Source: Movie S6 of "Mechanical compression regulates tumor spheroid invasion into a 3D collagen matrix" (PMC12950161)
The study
The authors modify a Transwell assay to put a constant compressive load on cell spheroids embedded in 3.5 mg/ml type I collagen, and follow cells within the spheroids and at their edge. They use malignant breast tumour cells (MDA-MB-231) and non-tumorigenic breast epithelial cells (MCF10A), each with and without load.

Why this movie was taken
It is the compressed MCF10A case; a separate movie shows the uncompressed control. The spheroid sits in a 115 µm deep well under a weighted insert (nominal strain about 44%). About 1 in 20 cells is GFP-labelled (green) so single cells can be tracked; the other cells are unlabelled and dark. The supplement's caption names MDA-MB-231 in the cell mix, probably a copying slip, as the frame label says MCF10A. Single panel, widefield epifluorescence, 20X, focused on the spheroid's middle plane, so out-of-focus cells look blurred. One frame per 10 min for 16 h; the printed clock is h:min, with 00:00 about 2 h after the collagen set. No scale bar is visible.

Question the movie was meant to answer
How do the labelled cells within an MCF10A spheroid move over time under constant compression?

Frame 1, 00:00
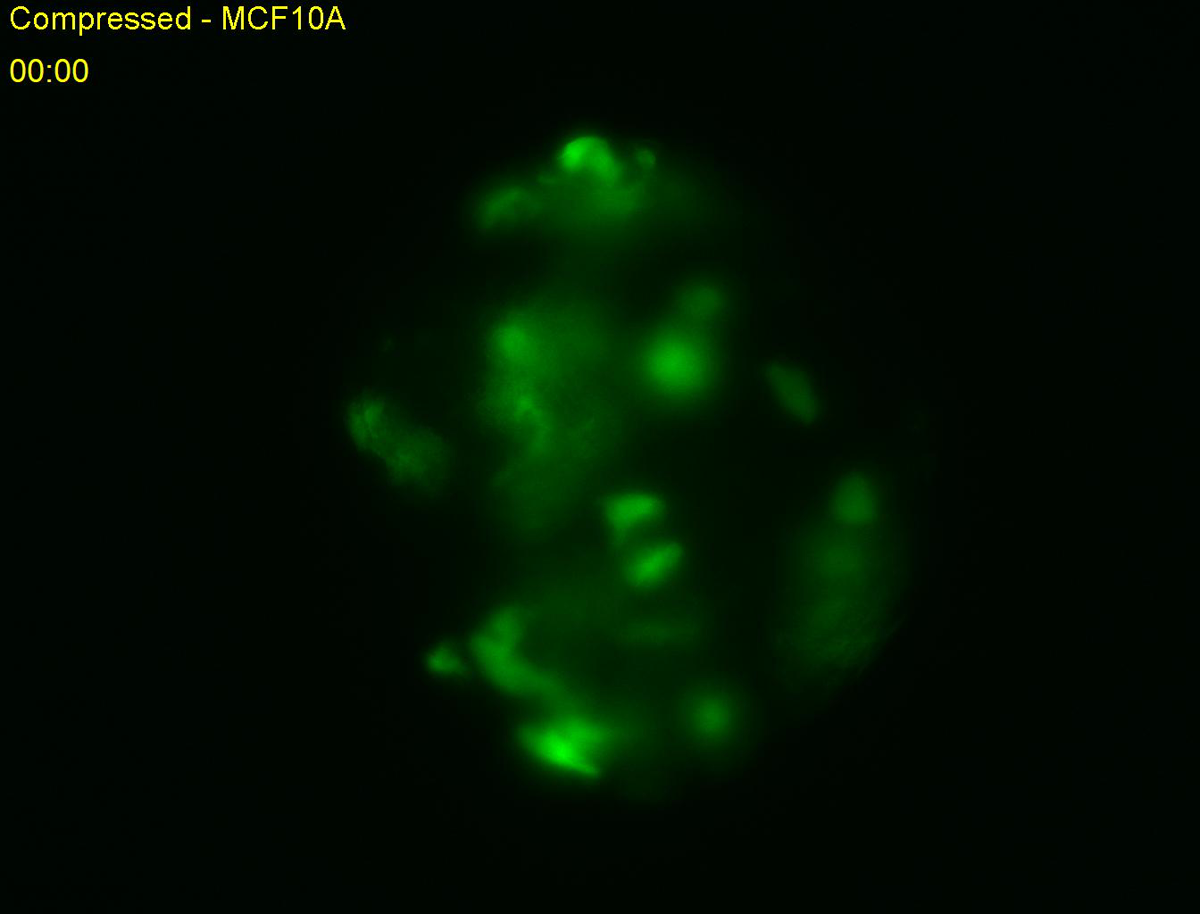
This spheroid is a packed ball of MCF10A cells, non-tumorigenic breast epithelial cells that normally hold together through E-cadherin junctions coupled to cortical actomyosin, and grip surrounding collagen through integrins. Neighbours therefore tend to move together, and a cell changes position only by remodelling its junctions. The weighted insert flattens the spheroid and its collagen. In other epithelia, such loading can raise cortical tension, force water out of cells and jam them, or instead trigger spreading and migration. The experiment asks which prevails here, using the roughly one in twenty GFP-expressing cells as tracers among unlabelled neighbours.

About two hours after the collagen set, the spheroid is compact: labelled cells and their faint haze fill a rounded body, and no labelled cell has clearly invaded the matrix, though one small cell sits at the rim. Several cells near the edge are elongated, some along the boundary, whereas two wedge-shaped interior cells face each other across a narrow dark gap, possibly daughters of a recent division or simply neighbours. Broad, hazy signals are probably cells above or below the focal plane, so their size is unreliable. One frame cannot show motion, nor whether load caused these shapes.

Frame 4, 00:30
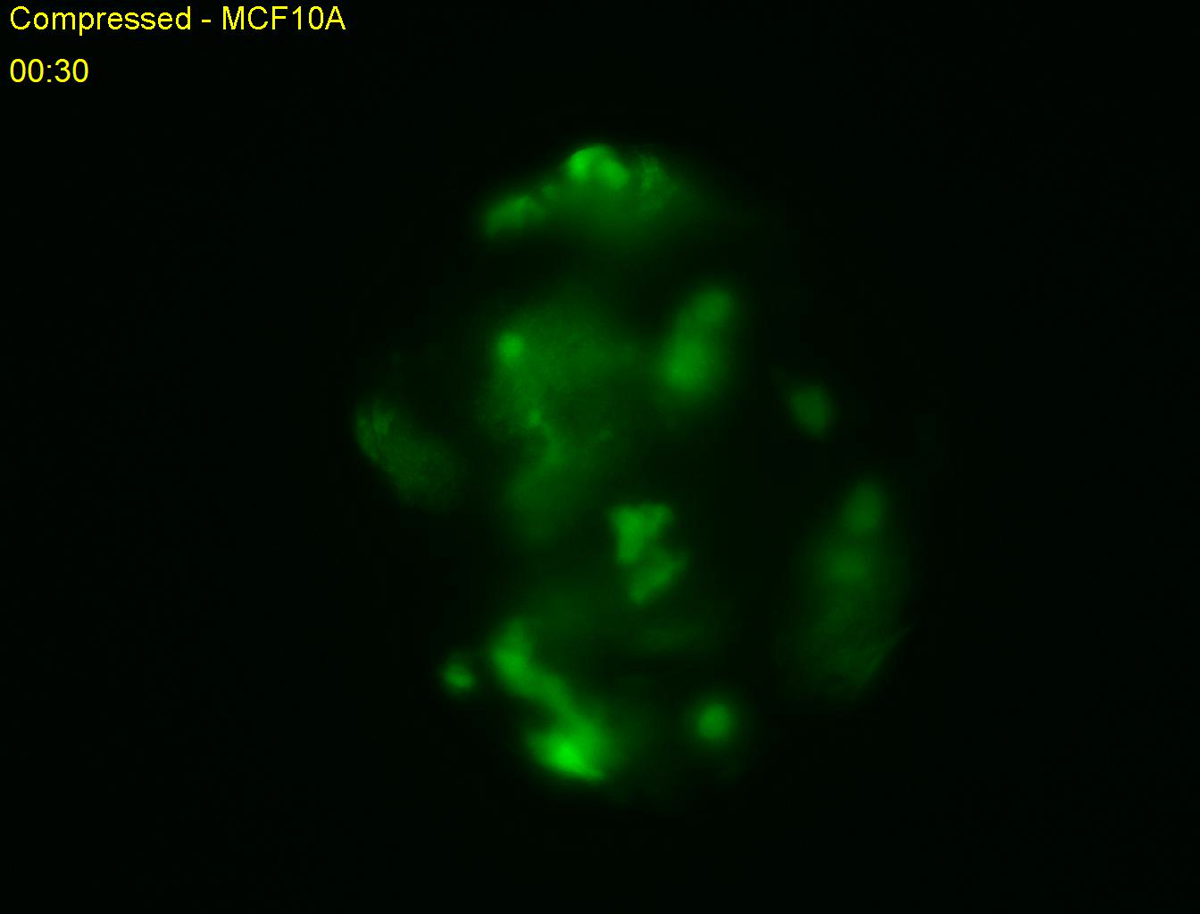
The cells are reshaping in place much faster than they exchange neighbours, so load has not frozen their cortices. The two wedge-shaped interior cells are the clearest case: within ten minutes they go from compact bodies to dimmer, irregular ones, close the dark gap and then stay in contact. That favours the earlier idea of new daughters, which typically respread and rebuild a shared junction after cytokinesis as cortical tension falls, though the division itself was not seen and they could be ordinary neighbours.

The large round cell nearby stays round for twenty minutes, then lengthens toward its smaller labelled neighbour. It may be relaxing from a rounded state or shifting in depth. Near the opposite edge from the small rim cell, a spindle-shaped cell shortens, probably by retracting its trailing end.

Most labelled cells shift slightly together, which could be gel settling or stage drift rather than migration. None invades the collagen.

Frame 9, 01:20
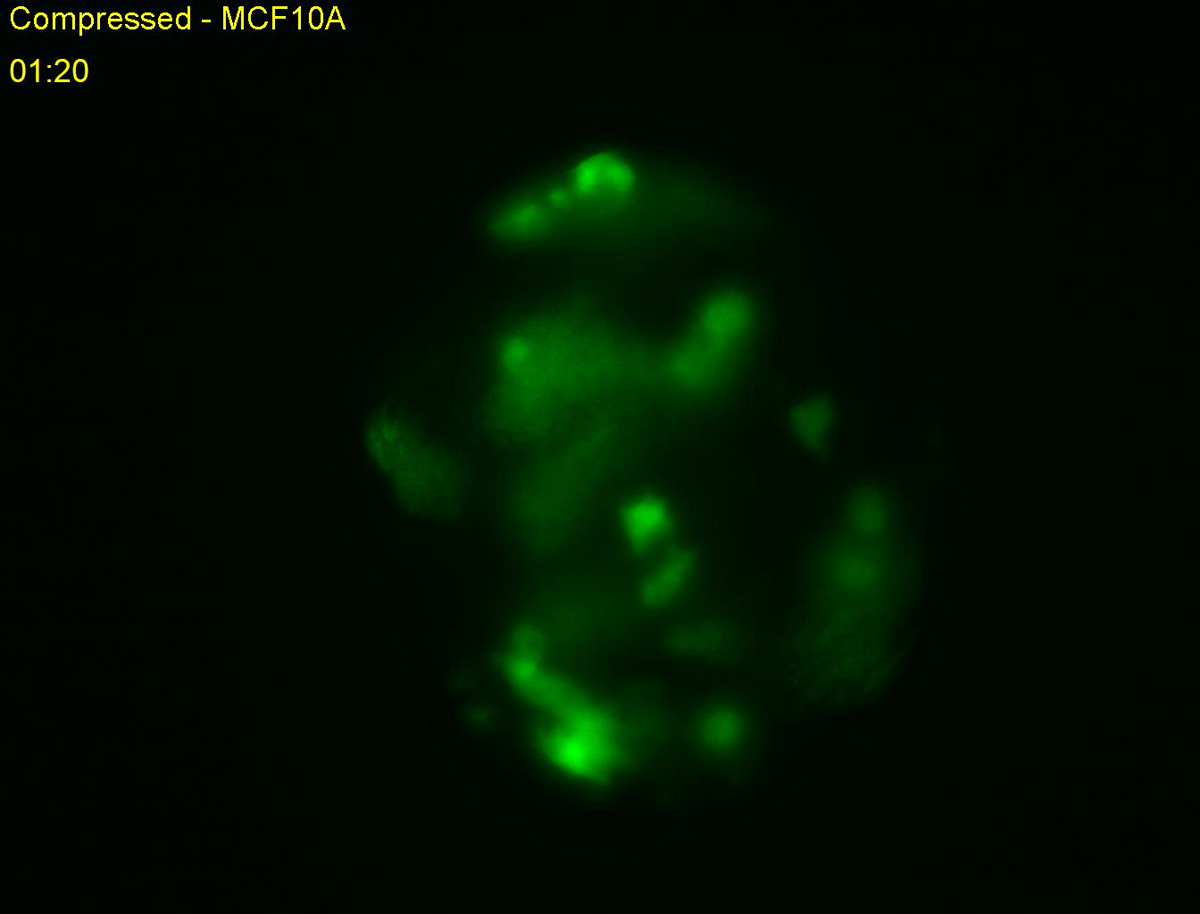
The labelled cells keep changing shape over fifty minutes but hold their order among neighbours, as expected where junctions stay engaged while actomyosin remodels each cortex. In the suspected daughter pair, one cell draws in its corners and becomes compact and brighter, probably because its cytoplasmic GFP is gathered into a thicker body, while its partner becomes a short rod. A dark gap reopens between them, so my earlier remark that they stay in contact no longer holds, and the case for respreading daughters weakens.

The large interior cell and its smaller neighbour also trade prominence: the larger narrows as the smaller swells and rounds, through reshaping or movement in depth. A small rim cell fades into faint pieces, which could be death and fragmentation or loss of focus. At the opposite rim, a granular patch condenses to a spot, then vanishes, equally ambiguous.

A small shared shift persists, probably mostly drift. No labelled cell invades the collagen.

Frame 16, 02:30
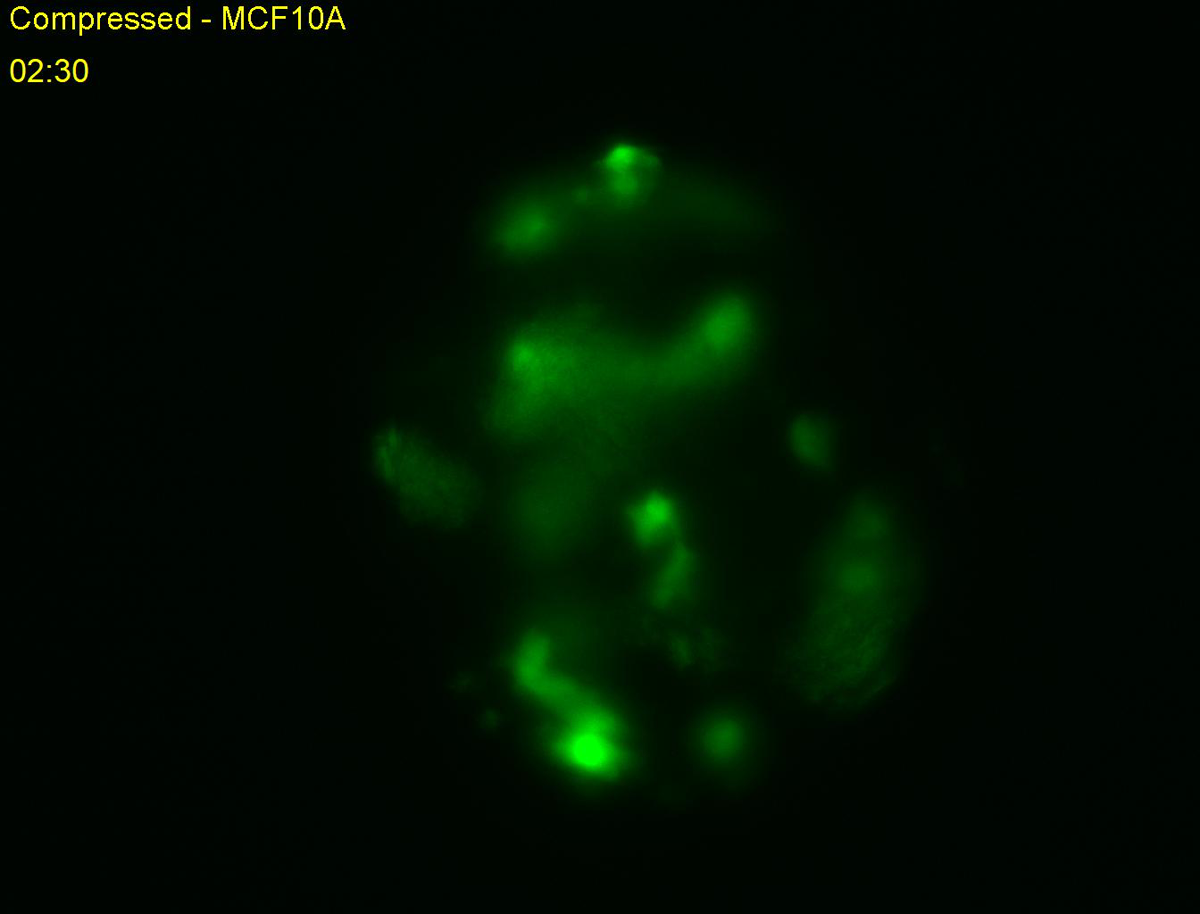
The spheroid still behaves as a cohesive tissue under load: over seventy minutes its labelled cells reshape or shift only slightly while keeping their order. The fastest change is at the rim, where a cap-shaped cell fills out and then, within the last ten minutes, draws into a bright outer tip with a dimmer body behind it. Such speed suits a cortical contraction or short protrusion pushing against the collagen, though a tilt in depth could look similar; it has not left the spheroid.

The brightest cell near the opposite pole gathers into a rounder body with a kinked tail, consistent with actomyosin contracting its cell body, or with two overlapping cells. The wedge-shaped cell near the flank loses its corners and shifts slightly along the rim. In the suspected daughter pair, the rod-like cell extends and nearly closes the gap again, so this contact probably fluctuates. Just beyond it, a flat cell breaks into faint pieces by 02:00, through fragmentation or loss of focus.

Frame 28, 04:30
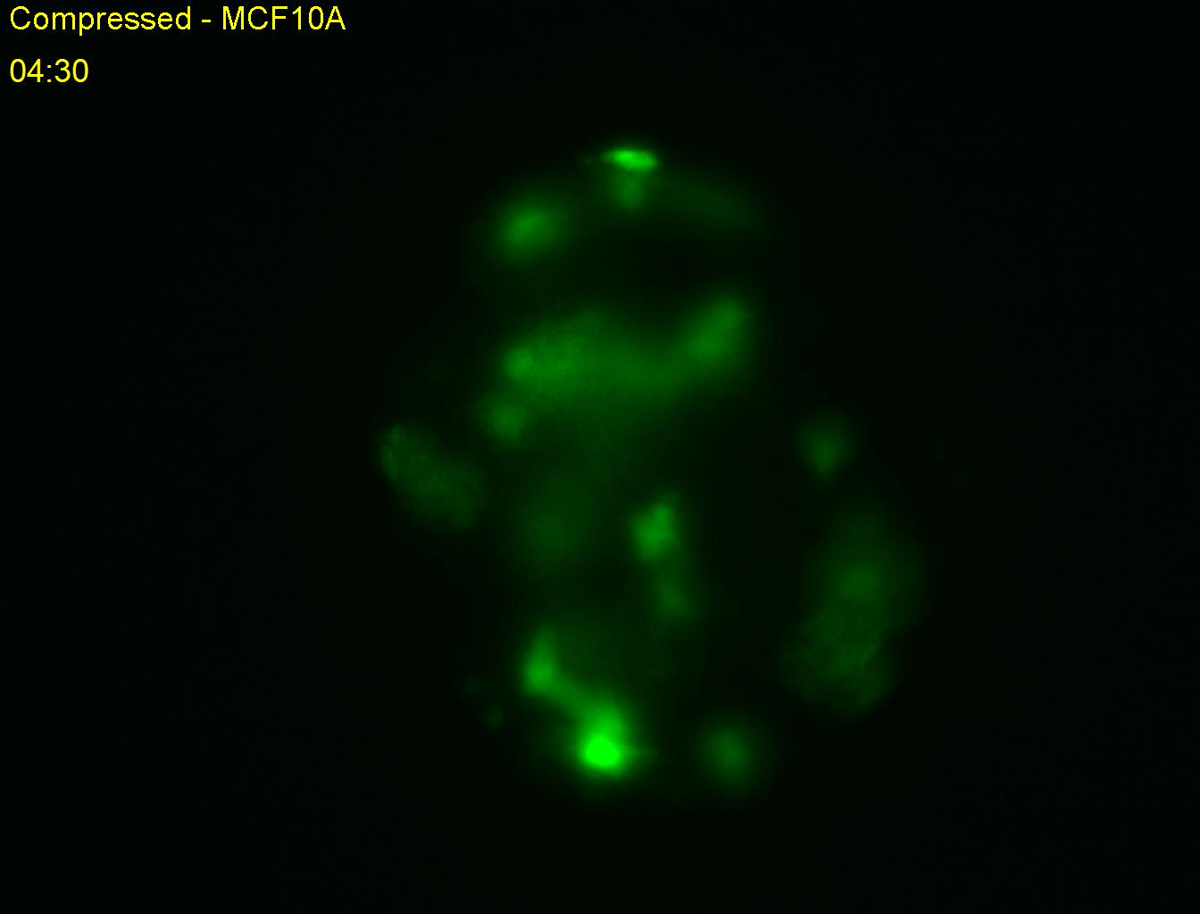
The spheroid has settled into slow remodelling without rearrangement: over two hours under load, its labelled cells keep their order, and the small displacements they share look mostly like drift. Intact junctions, perhaps with crowding, would explain this, though one compressed spheroid cannot show that load is the cause.

The rim cell is the exception. By 02:50 its bright tip has become a cap along the boundary, and by 04:30 it is a thin lens with a dim body still behind it. This weakens my idea of a protrusion pushing into collagen; the cell, or one of two overlapping cells, is more likely spreading along the interface through integrin adhesion.

In the suspected daughter pair, the rod-like cell shortens, broadens and dims while its partner stays compact and lobed. The faint pieces beyond them blur away, through clearance or loss of focus. Beside the large central signal, a small rounded body gradually becomes distinct, perhaps a cell separating or changing depth. No labelled cell invades.

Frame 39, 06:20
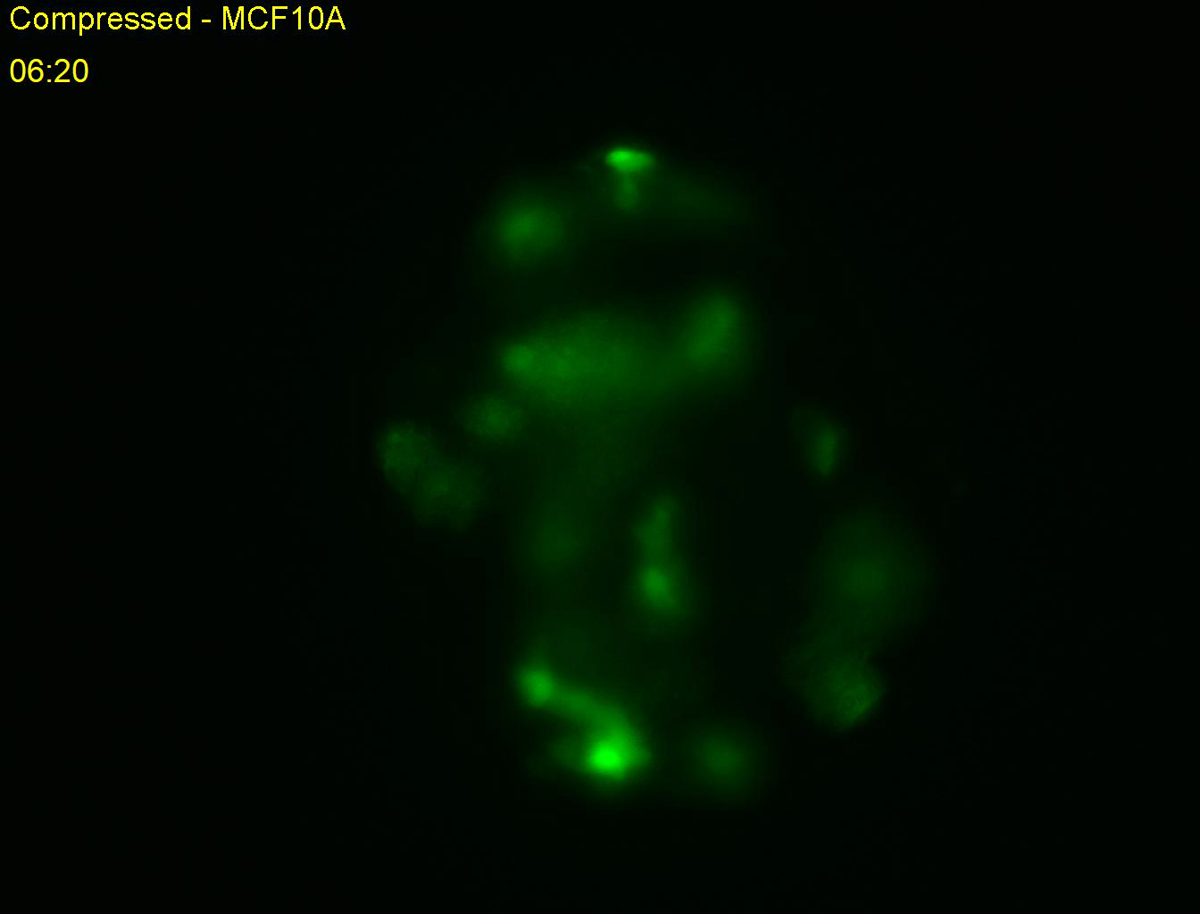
The spheroid still does not flow, but one interior cell body now travels within it. In the suspected daughter pair, the compact lobed body thins between about 05:10 and 06:00 as the cytoplasmic GFP peak slides into the end that was dim, leaving one continuous elongated profile with a thin remnant where the body had been. From 04:30 to 06:20 the peak advances about one body length, far more than the shared drift. This makes me doubt the pair reading: a single elongated cell moving its body along its length, as actomyosin can drive, would fit, as would two cells sliding over each other or changing depth.

The bright cell near the pole withdraws the spur at the end of its tail, which becomes a rounded knob, while the connecting arm thickens and arches. Actomyosin retraction probably drives this, though two overlapping cells remain possible. On one flank, part of the broad hazy signal condenses into a compact body; on the other, a cell becomes two-lobed, from reshaping, overlap or possibly division. The rim lens barely changes, as expected of stable adhesion. No labelled cell invades.

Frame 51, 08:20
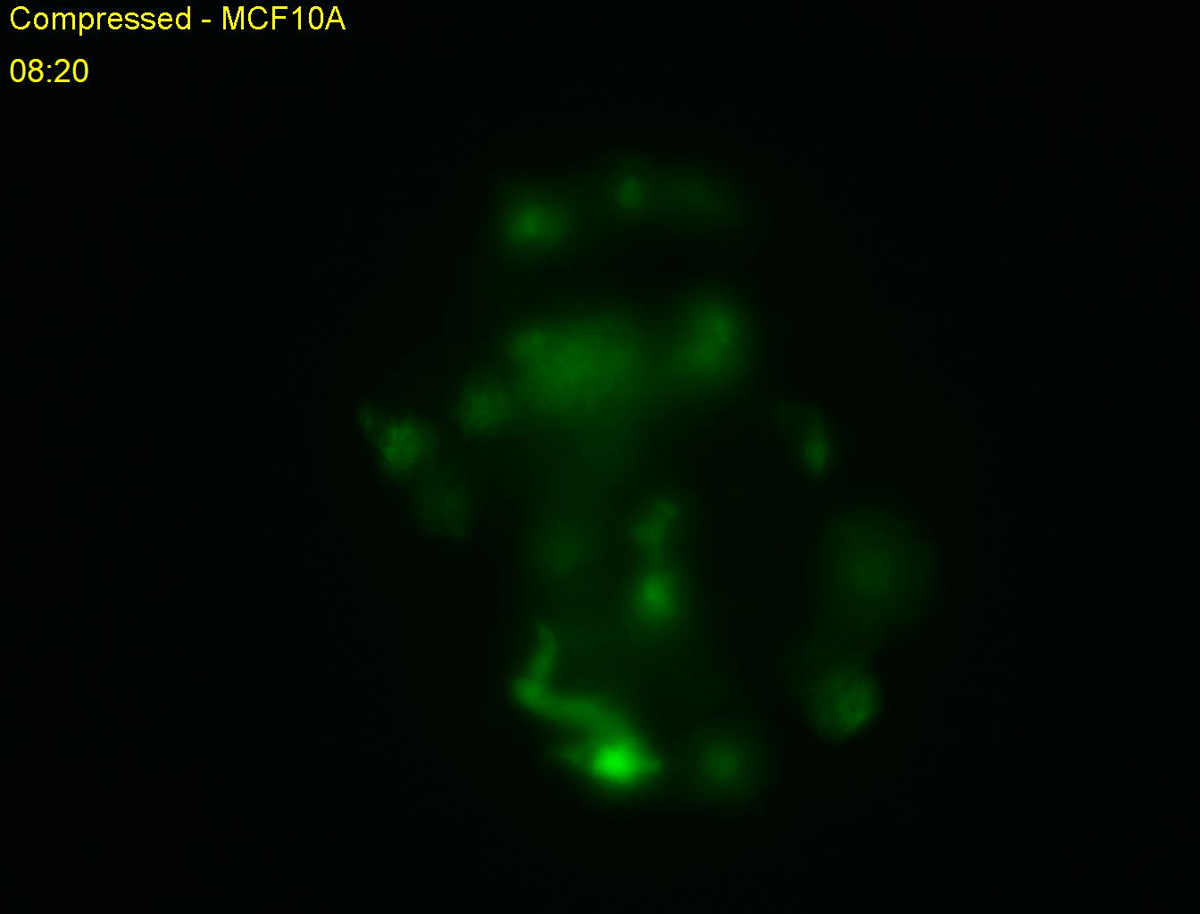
The spheroid keeps its overall order, but cells at its edge turn more dynamic, so the stable adhesion I inferred for the rim lens no longer holds. The lens dims to about half its peak by 08:00 while its labelled neighbours change little. From about 07:10 it extends a thin process along the boundary, which swells at its tip, stands apart as a spot at 08:00 and has almost faded by 08:10. The lens itself remains at 08:10 and is gone by 08:20, leaving only the dim body behind it. Neighbours keep their brightness across that last step, so a global focus shift is unlikely. Gradual movement out of the focal plane, detachment, or membrane rupture releasing the last cytoplasmic GFP could explain it. The surviving dim body favours two cells.

On the flank, the outer lobe of the two-lobed cell compacts and, from about 07:30, extends a pointed process outward while the inner lobe fades. This is probably an actin-driven protrusion probing the collagen, though its body has not left the spheroid. The bright cell near the pole regrows a thin process inward from its knob, so the earlier retraction was reversible. The suspected pair again narrows between its two ends, leaving its identity unresolved.

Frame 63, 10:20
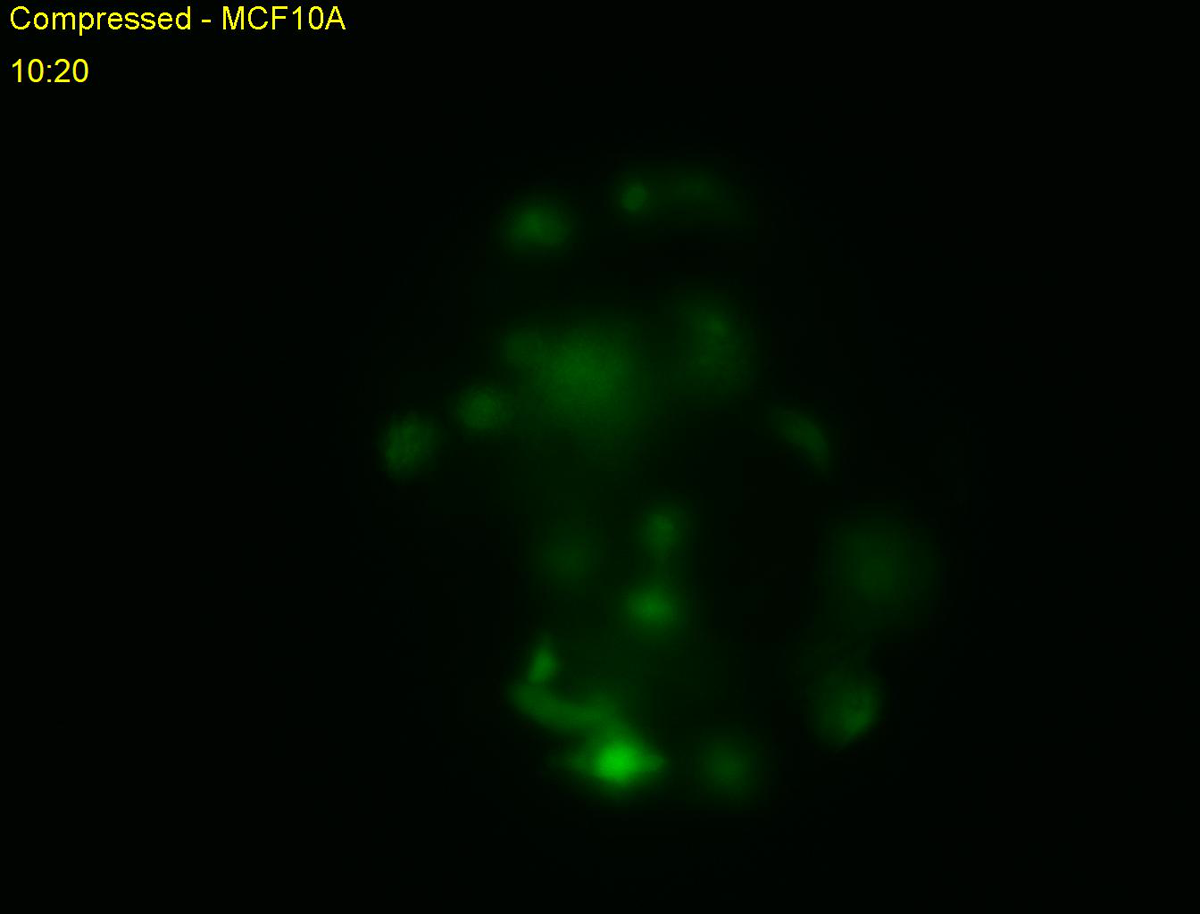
The spheroid keeps its overall order, but a second labelled body at its edge is lost from view while neighbouring cells pull in their extensions. The pointed process on the flank cell is gone by 08:40 and the cell stays rounded, so that probing was brief and did not lead to invasion; actomyosin retraction would explain it.

The inner lobe of this two-lobed cell stands apart as its own compact body by 08:40, which favours two cells over one reshaping. It persists to 09:20, stretches and blurs at 09:30, and by 09:40 only a small fragment farther along the rim and a faint haze remain; nothing returns by 10:20. Loss within twenty minutes beside a sharp neighbour suits membrane rupture and leakage of cytoplasmic GFP, or a quick move out of the focal plane, better than slow fading. The dim body left behind the vanished rim lens, by contrast, stays in place. On the opposite flank, a cell evens out into a thin crescent along the boundary, as if spreading there.

Near the pole, the bright cell's inward process shortens into a stub behind a narrow constriction, so it could be a separate cell. The suspected pair becomes two compact bodies joined by a faint bridge, which slightly favours two cells.

